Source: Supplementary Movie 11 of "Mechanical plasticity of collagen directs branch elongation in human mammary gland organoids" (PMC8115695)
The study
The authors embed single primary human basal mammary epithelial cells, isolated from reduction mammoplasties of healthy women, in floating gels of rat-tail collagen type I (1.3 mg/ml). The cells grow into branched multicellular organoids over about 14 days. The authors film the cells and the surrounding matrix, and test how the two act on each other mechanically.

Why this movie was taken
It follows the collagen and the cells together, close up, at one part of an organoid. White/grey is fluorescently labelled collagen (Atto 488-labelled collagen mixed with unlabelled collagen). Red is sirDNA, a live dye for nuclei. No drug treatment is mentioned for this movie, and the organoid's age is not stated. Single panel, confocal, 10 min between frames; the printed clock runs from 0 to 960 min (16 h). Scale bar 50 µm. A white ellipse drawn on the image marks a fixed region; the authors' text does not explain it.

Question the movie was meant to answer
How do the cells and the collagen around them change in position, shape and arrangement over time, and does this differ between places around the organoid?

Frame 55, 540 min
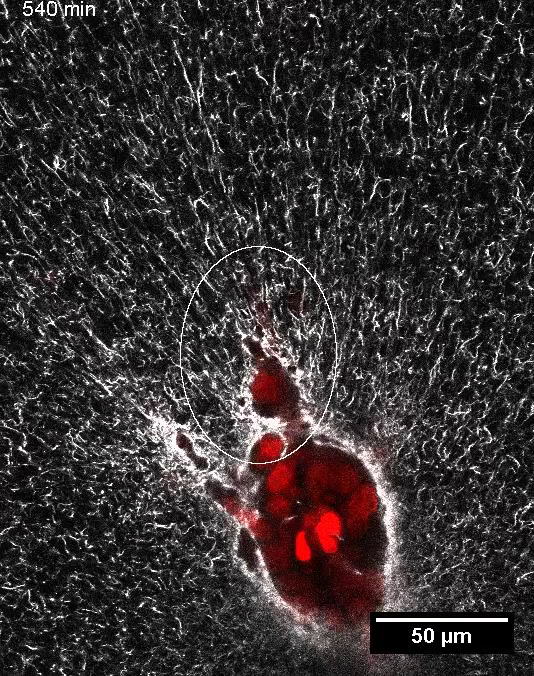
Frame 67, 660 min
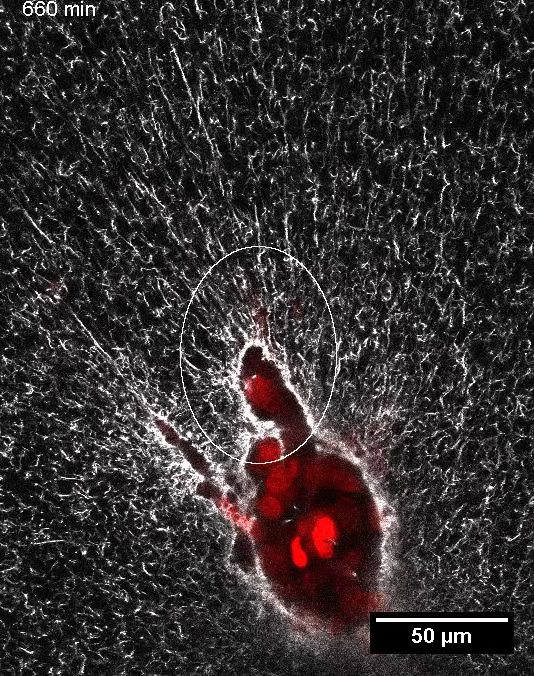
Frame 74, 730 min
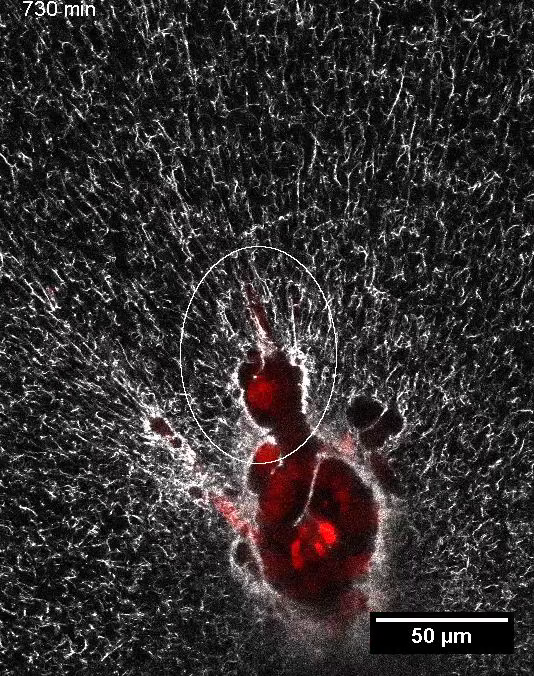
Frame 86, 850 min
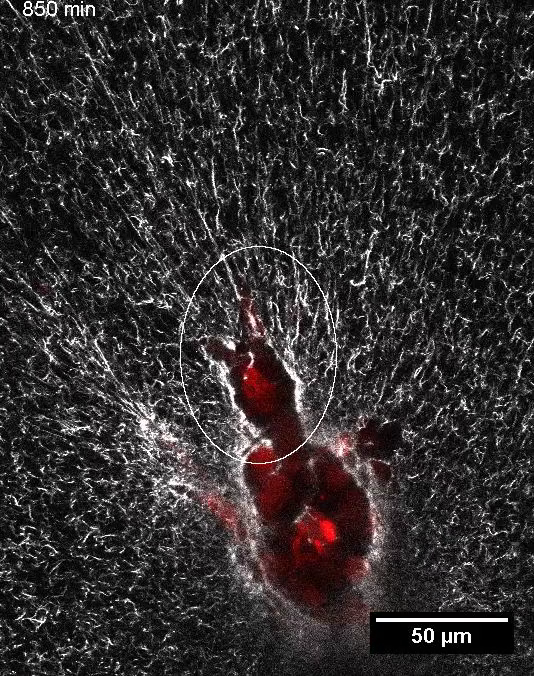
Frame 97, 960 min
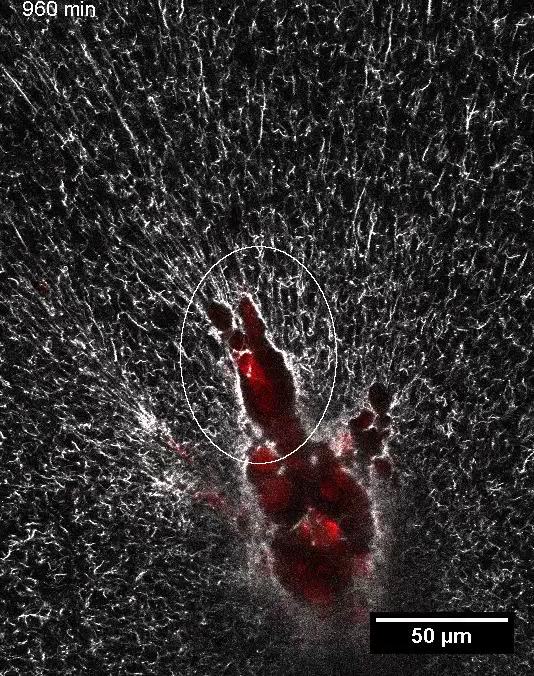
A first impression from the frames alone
A collagen strand enters the leading cell's space and stays against its nucleus for about 5 h. Seen: a small bright collagen point sits on or beside the leading nucleus by about 650-710 min. From 730 min a curved strand runs from the finger's front into the cell-filled space and ends near that point. It is still there, kinked or looped, at 900-960 min, and the nucleus beside it stretches forward. It persists through several focal steps, unlike most fibres in view. Inference: the fibre may lie in a groove in the leading cell, mark the boundary between two leading cells, or be a fibre the cell has hooked or partly internalised. If it crosses the nucleus's path it could be a local obstacle, which would give the nuclear lag a specific cause rather than general crowding. The notes do not discuss this strand.

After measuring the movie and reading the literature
Nucleus moves past a collagen strand inside finger
In one organoid, a collagen strand with a bright end stays in the cell-filled tip for about five hours, but the nucleus beside it had stopped moving hours before the strand appeared and later stretched forward past it, so nothing here shows that the strand holds the nucleus back.

What this movie cannot test comes first: it has no membrane or nuclear-envelope label and shows one plane, so it cannot say whether the strand is outside the membrane, and no strand was cut, so cause is untested. Everything about the strand rests on one strand beside one nucleus in one organoid.

Human mammary organoids push fingers of cells into collagen. In this finger a thin collagen strand lies inside the cell-filled space and ends in a bright point at the front-left of the leading nucleus. The point is found in 31 of 31 frames from 660 to 960 min, with contrast about twenty times that of the cell interior, through changes of focus; none of 229 fibre spots outside lasts as long with the same tracker. The strand itself goes in and out of view.

Its origin can be watched. At 600-650 min a patch of cage collagen at the left wall overlaps the edge of the nucleus. The finger widens past it and leaves the point. By 690 min a strand joins the point to the collagen cap in front, and later arches to the left wall. The simplest reading is cage collagen caught in a cleft or groove. One result goes against a firm tie: the left wall shifts 7 px and back while the point shifts only 2-3 px. Bright collagen objects also lie inside the organoid body in 13 of 13 sampled frames. Movie 8 shows a wedge of collagen between cells, but appears to be the same organoid earlier, so it is no independent repeat.

The suggested consequence, a local obstacle that explains the nuclear lag, is not supported. The nucleus sat at the same place from about 430 min, some 220 min before the point appeared, and the cell front was already ahead of it. Its front edge stayed close to the point from 650 to 780 min. It then advanced about 8 µm and elongated with the strand still there, at four thresholds. A second nucleus coming into view could explain part of this: two red maxima appear at frames 93 and 97, but not at 91 or 95. Earlier obstruction by collagen outside the plane remains possible.

The paper reports leading nuclei squeezing through cage holes (Fig 4f, Fig S4e) and uses this movie for cage formation; Figs 1-4 and S4 show no discussion of the strand. Nuclei bypassing single collagen fibres is already published with better labels (PMC9376816). What is left is a modest new setting.

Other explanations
1) Boundary between two leading cells (about 40%, sub-case of the best explanation). For: red on both sides of the strand at 89-97; separate red maxima at (364,250) and (373,254) in frame 97 and at (358,252) and (373,255) in frame 93; a left finger grows there at the same time. Against: one connected red blob at four thresholds, and no second front maximum at 91 or 95. Chroma blocks several px wide prevent a decision. If true, the 'advance' could partly be a second nucleus coming into view. 2) Groove in one cell, nucleus deforming around it (about 30%, other sub-case). For: single blob, eccentricity 0.9. Against: no notch can be resolved. 3) Internalised fibre (about 10%). For: compact bright end. Against: connected to outside collagen, does not move with the nucleus. 4) Strand above or below the cell in the optical section (about 15%). For: one plane, changing focus, the strand itself comes and goes. Against: the point keeps contrast 118-160 in 31 of 31 frames. 5) Strand as a stop for the nucleus (about 8%). For: nuclear front within a few px of the point in frames 66-79. Against: timing above. Collagen outside the plane acting earlier cannot be excluded. Rivals 3-5 are not all exclusive. 6) Compression, duplicated frames or bleed-through as the source of the strand: rejected.

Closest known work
Nearest, opened: PMC9376816. Nuclei bypass slender posts and single collagen fibres (about 0.4 µm) in 3D gels by local invagination, and posts do not slow the nucleus. Same: a thin collagen element beside a nucleus that gets past it. Different: single fibroblasts, envelope label and z-stacks, proven invagination. Left as new: only the setting, one multicellular epithelial tip with about 5 h of contact and no proof of invagination. Also: PMC8115695 (source, opened), nuclear squeezing through cage pores. PMC6814785 (passages opened), invadopodia on collagen fibres ahead of and around the nucleus in MDA-MB-231 cells. PMC6015082 (abstract only), MT1-MMP digest-on-demand and nuclear confinement. PMC10112963 (passages opened), cells slow at mammary bifurcation clefts; no collagen strand at a nucleus in those passages. PMC10903482 (passages opened), migration in human mammary organoids, no such strand in those passages.

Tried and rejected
Noise or tracking artefact, rejected with 8 interior seeds. Strand as cause of the nuclear lag: the nucleus was stationary first. Strand carried with the nucleus. Strand carried with bulk gel: right-mid and top gel shift about 20 and 14 px in y over frames 60-97, the point about -1 px over 67-97, though phase correlation is rough with changing focus. Threshold artefact in the nuclear advance: four thresholds agree. Rigid tie to the left wall: not shown, amplitudes differ. Nuclear notch at the strand: not measurable, chroma blocks too coarse. First count of internal collagen objects failed because the mask leaked into the gel; the repeat with a bounded mask worked, but it counts bright objects in one plane, not proven strands, and could include the wall dipping in. Movie 10 has no collagen channel.

